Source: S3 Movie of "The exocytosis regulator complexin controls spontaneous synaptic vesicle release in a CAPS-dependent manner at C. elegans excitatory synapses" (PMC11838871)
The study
The authors study two conserved regulators of synaptic vesicle release, CPX-1 and UNC-31, at excitatory (cholinergic) and inhibitory (GABAergic) neuromuscular junctions of C. elegans. They compare mutants by behaviour and by electrical recording from body wall muscle.

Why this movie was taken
It is one of a set of free-moving videos, one per genotype (wild type, single mutants, double mutants). The worms here are cpx-1(Δ12, syb3584), a CRISPR knock-in lacking the last 12 residues of CPX-1. A single bright-field-like view shows many dark worms on a pale background; there is no fluorescent marker. The methods describe 20 s recordings at 10 Hz of L4 worms on agar plates with a thin bacterial lawn, but one worm per plate, so it is unsure whether all those details apply to this group view. The printed clock runs from 0.0 to 19.2 sec in the frames supplied; playback is 4× speed. No scale bar is seen.

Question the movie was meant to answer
What body posture and movement do freely crawling cpx-1(Δ12) worms show?

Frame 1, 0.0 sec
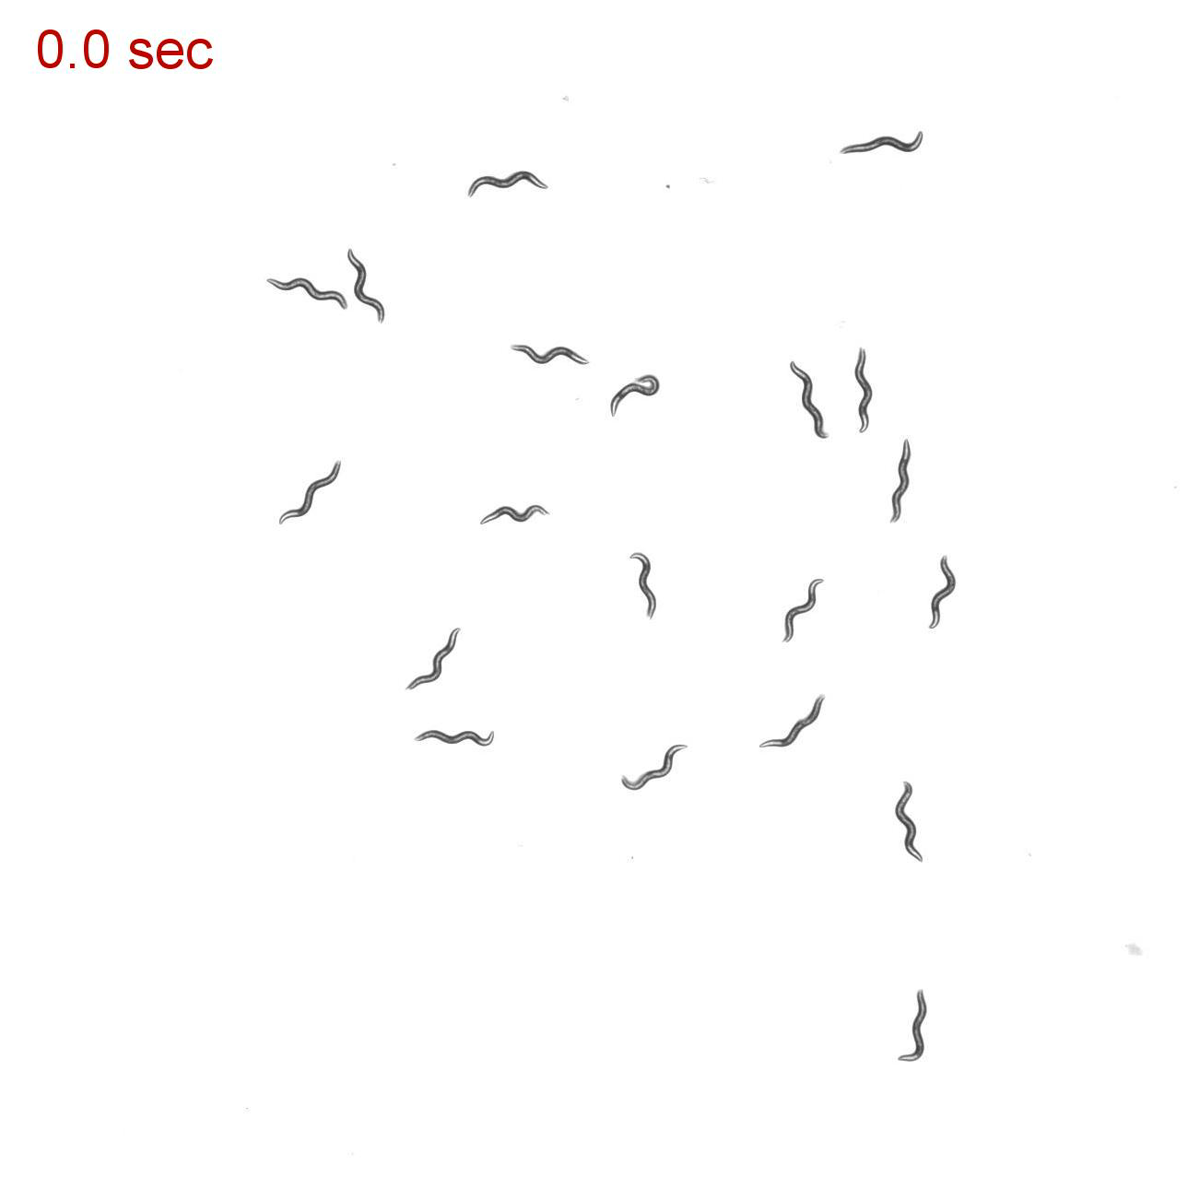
Each worm crawls by passing a bending wave along its body. Cholinergic motor neurons contract the body wall muscle on one side while GABAergic motor neurons relax the opposite side, and proprioceptive feedback helps carry each bend along the body. Posture therefore gives an indirect readout of how well excitation and inhibition are balanced at the neuromuscular junctions.

Complexin (CPX-1) binds the SNARE complexes that drive synaptic vesicle fusion. From earlier worm work, it restrains spontaneous fusion and also supports evoked release, and its C-terminal region, which binds vesicle membrane, is important for the restraint. These worms lack only the last 12 residues, so the movie asks whether losing that tip disturbs locomotion.

At the start, the circuit is still producing coordinated posture: nearly all of the roughly 20 worms hold smooth, alternating dorsal and ventral bends, with one to one and a half waves along the body. None looks limp or uniformly hypercontracted. Several curve more sharply at one end, probably from head bending or the start of a turn, and one has curled an end into a tight loop, which could be a reorientation turn or abnormal coiling. A single frame cannot show speed, direction or wave propagation, and without wild type alongside, subtle changes in bend depth cannot be judged.

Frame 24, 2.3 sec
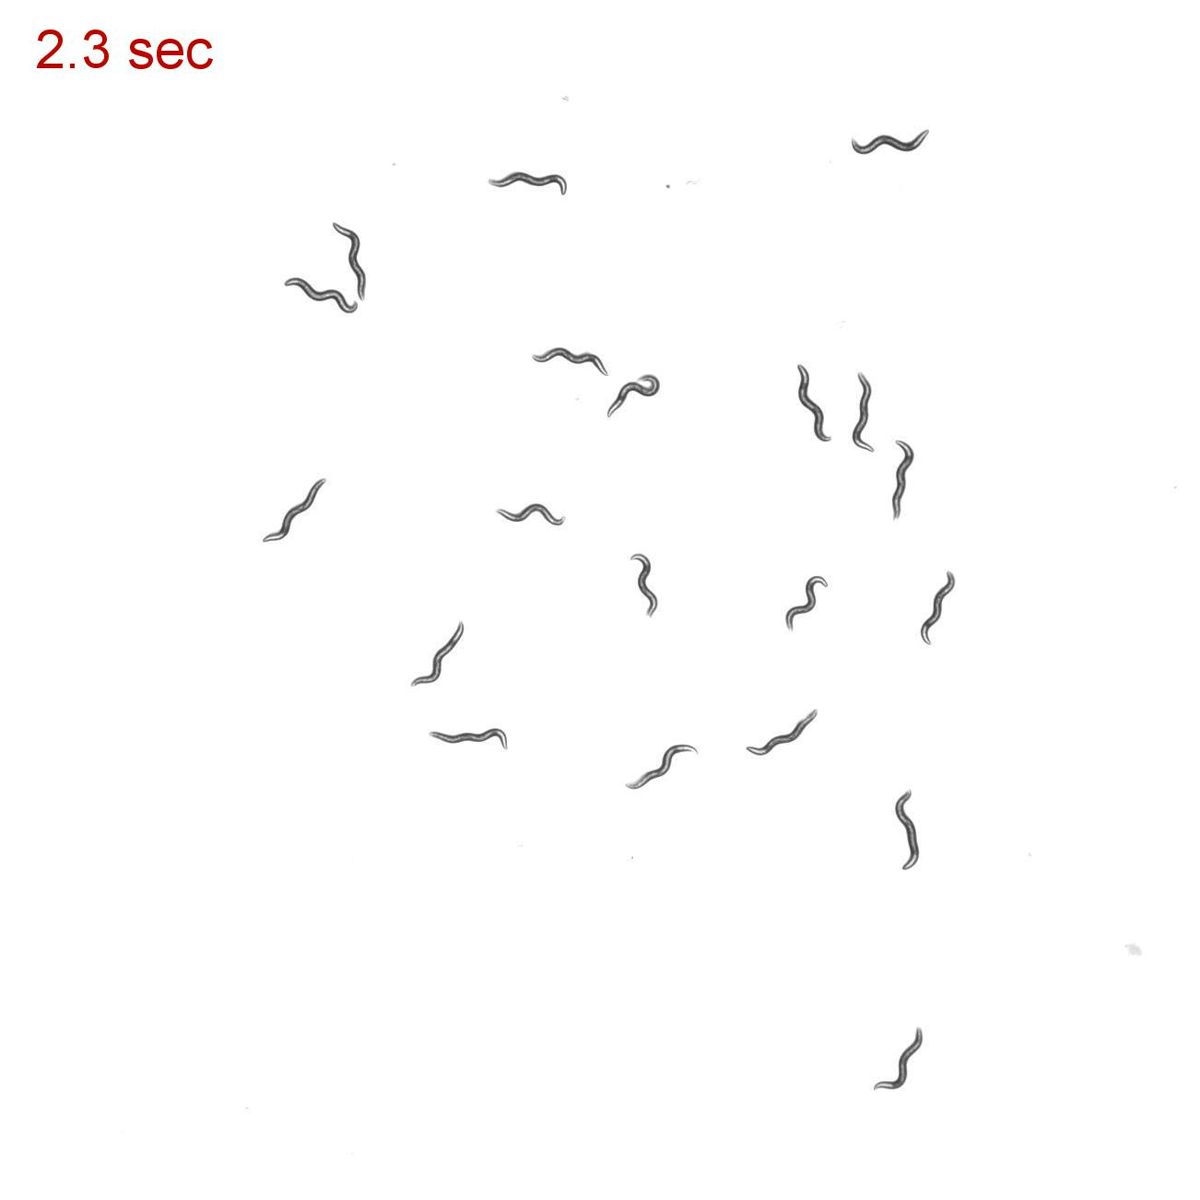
The motor circuit in these mutants generates a travelling wave in both directions, so transmitter release is phasic enough to drive both muscle sides in turn. Most worms slide head-first along their own body line while their bends shift. One of the upper worms swings its head to one side, across, and back in roughly 2 s, advancing about a quarter body length; the lowest worm covers about half.

At least four worms, however, are backing up by 2.3 s, recognisable because the fine-tipped tail leads and the clear, blunt head trails. The uppermost advances until about 1.3 s, then reverses; one on the right pauses and then backs; one on the left and one in the middle of the group have backed by a fifth to a quarter of a length. Command interneurons have probably shifted drive from B-type to A-type motor neurons. Wild-type worms also pause and reverse, so these events alone are not a defect.

In the looped worm it is the tail that is coiled; its head sweeps freely while the coil stays in place. That weakens the idea of a head-led turn, and suggests a sustained tail bend, a slow reversal or local sticking.

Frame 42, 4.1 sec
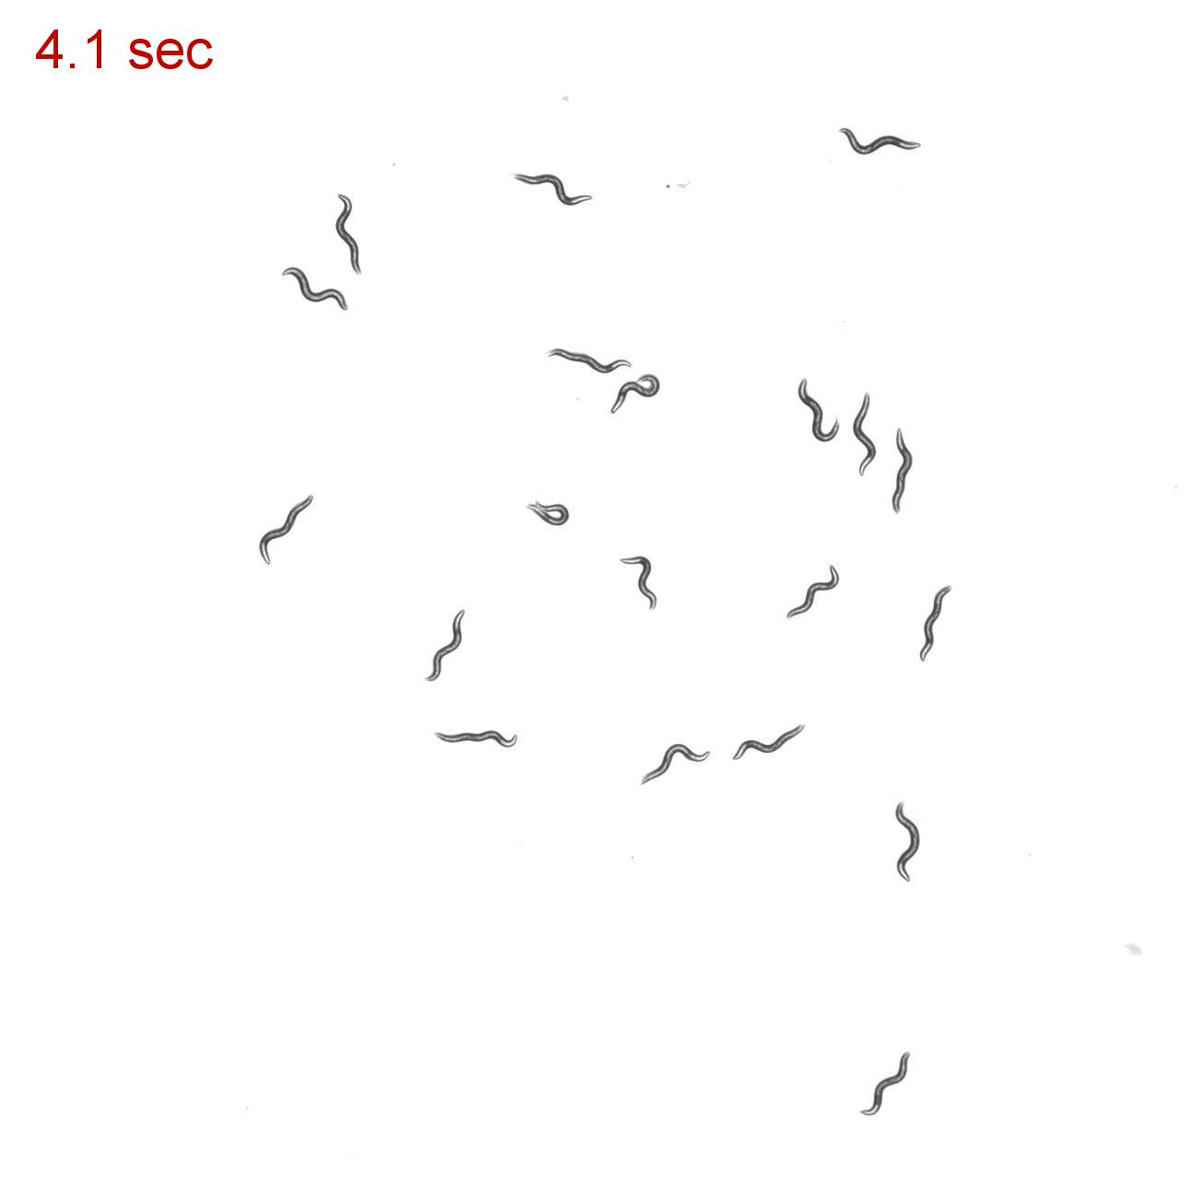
The worm in the middle of the group is reversing, and its backward wave ends in a very deep tail bend. Its clear, blunt head trails while the fine-tipped tail leads, curls over from about 2.3 s, and by 4.1 s lies folded back beside the head, closing the loop in roughly 1.5 s. The head is drawn backward by about half a body length meanwhile, so the body is still moving into the bend rather than seizing up in place. This resembles an omega turn in outline, but in a classical omega turn a head bend travels toward the tail as forward crawling resumes (PMC5030097). Here the tail bends first, so muscle on the inner side of the posterior body probably stays contracted during backward drive.

A worm on the right does the same less strongly: it backs up and its tail bends into a U by about 4.1 s. Deep posterior bending thus accompanies reversal in more than one animal. The looped worm, also coiled at the tail, barely moves, so a held bend or sticking remains possible there.

Elsewhere, the circuit keeps propagating waves. Several worms advance about a third of a body length, while the left worm that had backed up starts forward again from about 3 s, and others mostly bend one end with little progress.

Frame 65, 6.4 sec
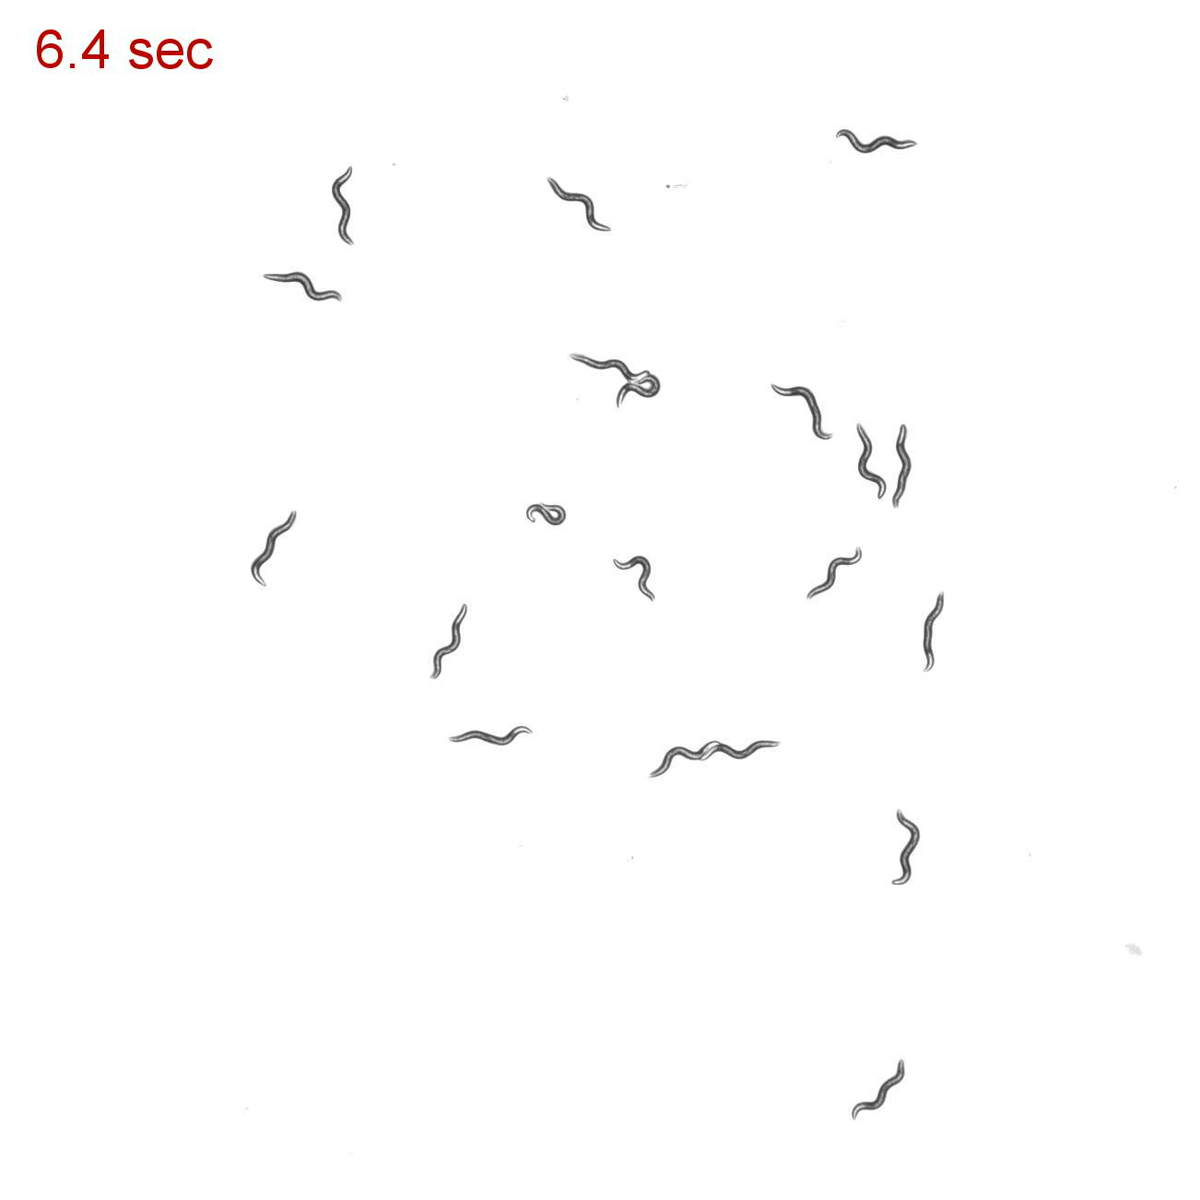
The middle worm switches from backing up to crawling forward, while its deep tail bend is still closed. From about 5.2 s its head bends across the tail and hooks outward, so a new head bend starts the forward wave before the posterior muscle has relaxed. The fold itself has lasted more than 2 s; whether that is long for this kind of reversal needs wild type.

Other reversals end too. The right-hand worm with the U-shaped tail swings its head to a new side by about 5.4 s and begins forward, its tail hook opening as it goes. An upper worm swings its head across by about 5.6 s, and its body follows for nearly half a length. The uppermost worm barely moves, so propulsion remains uneven although waves still propagate.

The persistently coiled worm offers a small, uncontrolled touch test: a crawling neighbour's head reaches its coiled tail by about 5.2 s and pushes onto it, yet it neither uncoils nor clearly moves away. Gentle contact need not trigger escape. Near the bottom, two worms meet head to head by about 6.0 s and start to slide past each other without backing.

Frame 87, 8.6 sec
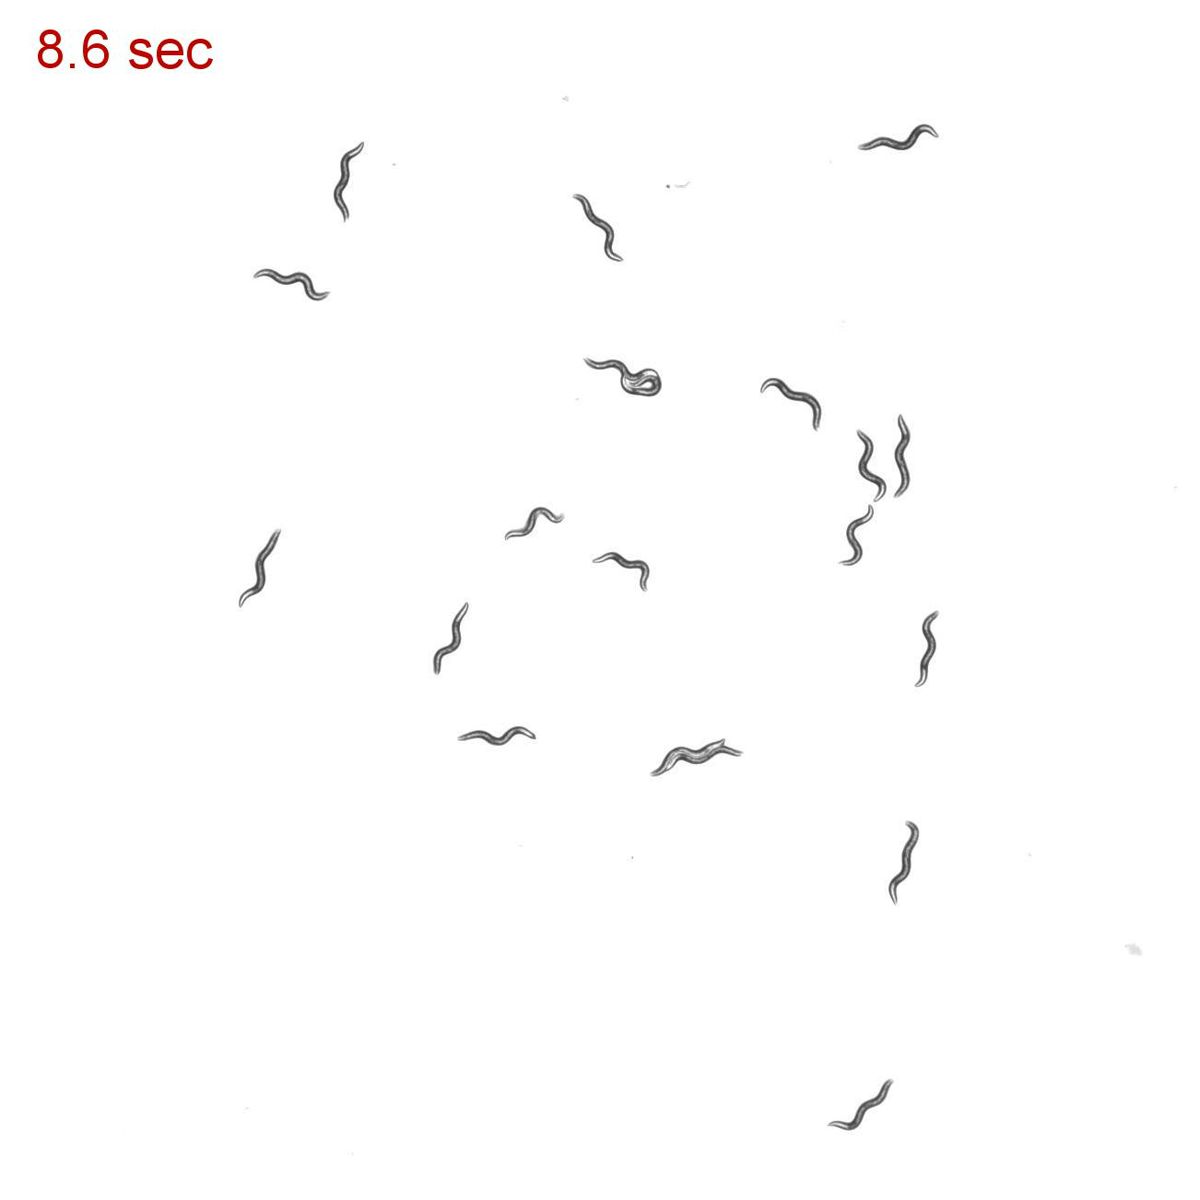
The middle worm completes a reversal and resumes forward crawling, so this mutant can release a deep tail contraction and return to alternating bends. From about 6.8 s its head leads out on the side it faced before, and the tail is drawn out of the loop behind it; by 8.6 s the body is an open wave. From first curling to clear opening takes roughly 5 s. Its new path points only some 40 degrees from its first head direction, so this was a back-up with a modest change of course, not a turn-round.

The other coiled worm keeps its tail coil, but its head is active. The head draws back a short way from about 6.8 s, then sweeps in beside the coil between 7.4 and 8.0 s and lies against the neighbour. This could be a slow response to the neighbour's contact or ordinary head searching.

Propulsion is still intermittent: the uppermost worm, nearly stationary before, swings its head across and advances about a third of a length, and one right-hand worm steers by over half a length, bringing its head up to that of the worm above by 8.6 s. Near the bottom, one worm slides about half a length along another with matching bends, probably through mechanical contact and the shared surface film.

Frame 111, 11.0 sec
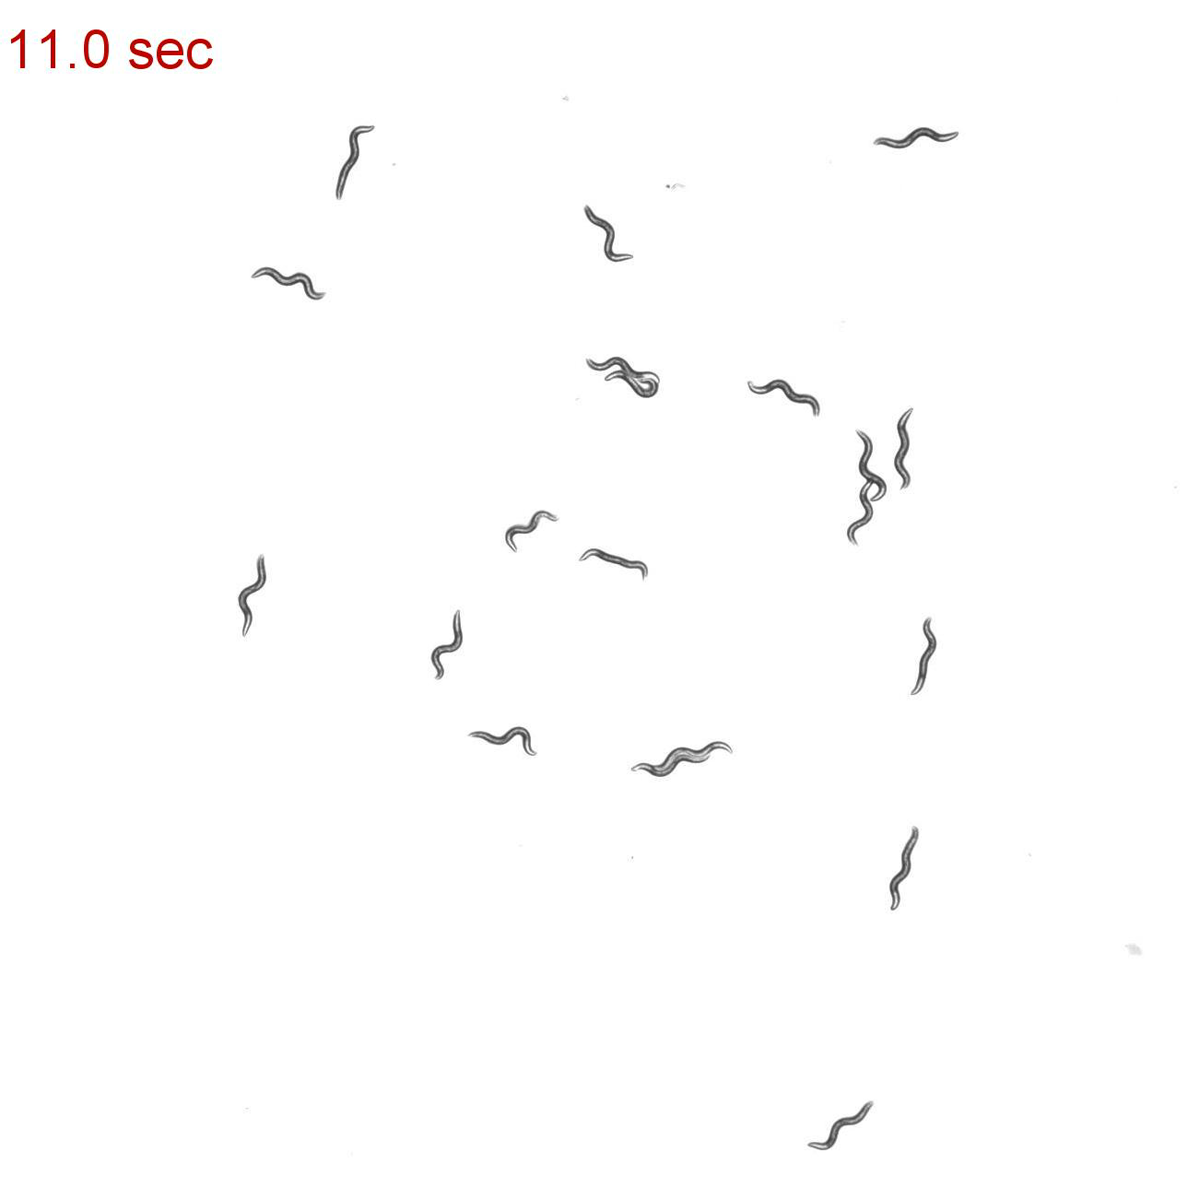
The coiled worm starts crawling forward, so the idea that it was locked or stuck weakens. From about 9.0 s its head pushes out along the neighbour's flank toward the neighbour's tail, and by 11.0 s its front half lies free there. The tail coil draws out into a hairpin in the same place, which is what a body following its own track would do; the posterior bend itself remains.

Another worm loses its midbody bends: by 11.0 s its trunk is nearly straight while both ends curve to the same side. This could be a wave passing between phases or a brief drop in trunk drive; a return of alternating bends would favour the first.

On the right, meeting head to head is followed by a small retreat. As the lower worm's head comes up, the upper worm backs by about a sixth of a length until roughly 9.2 s. The lower worm then pushes its head into it by about 9.8 s, and this time the upper worm hooks its head around without backing. The first retreat may be touch-evoked, although a spontaneous reversal is possible. The paired worms keep sliding with bends in phase. Several others advance a quarter to a third of a length, so crawling stays coordinated but uneven.

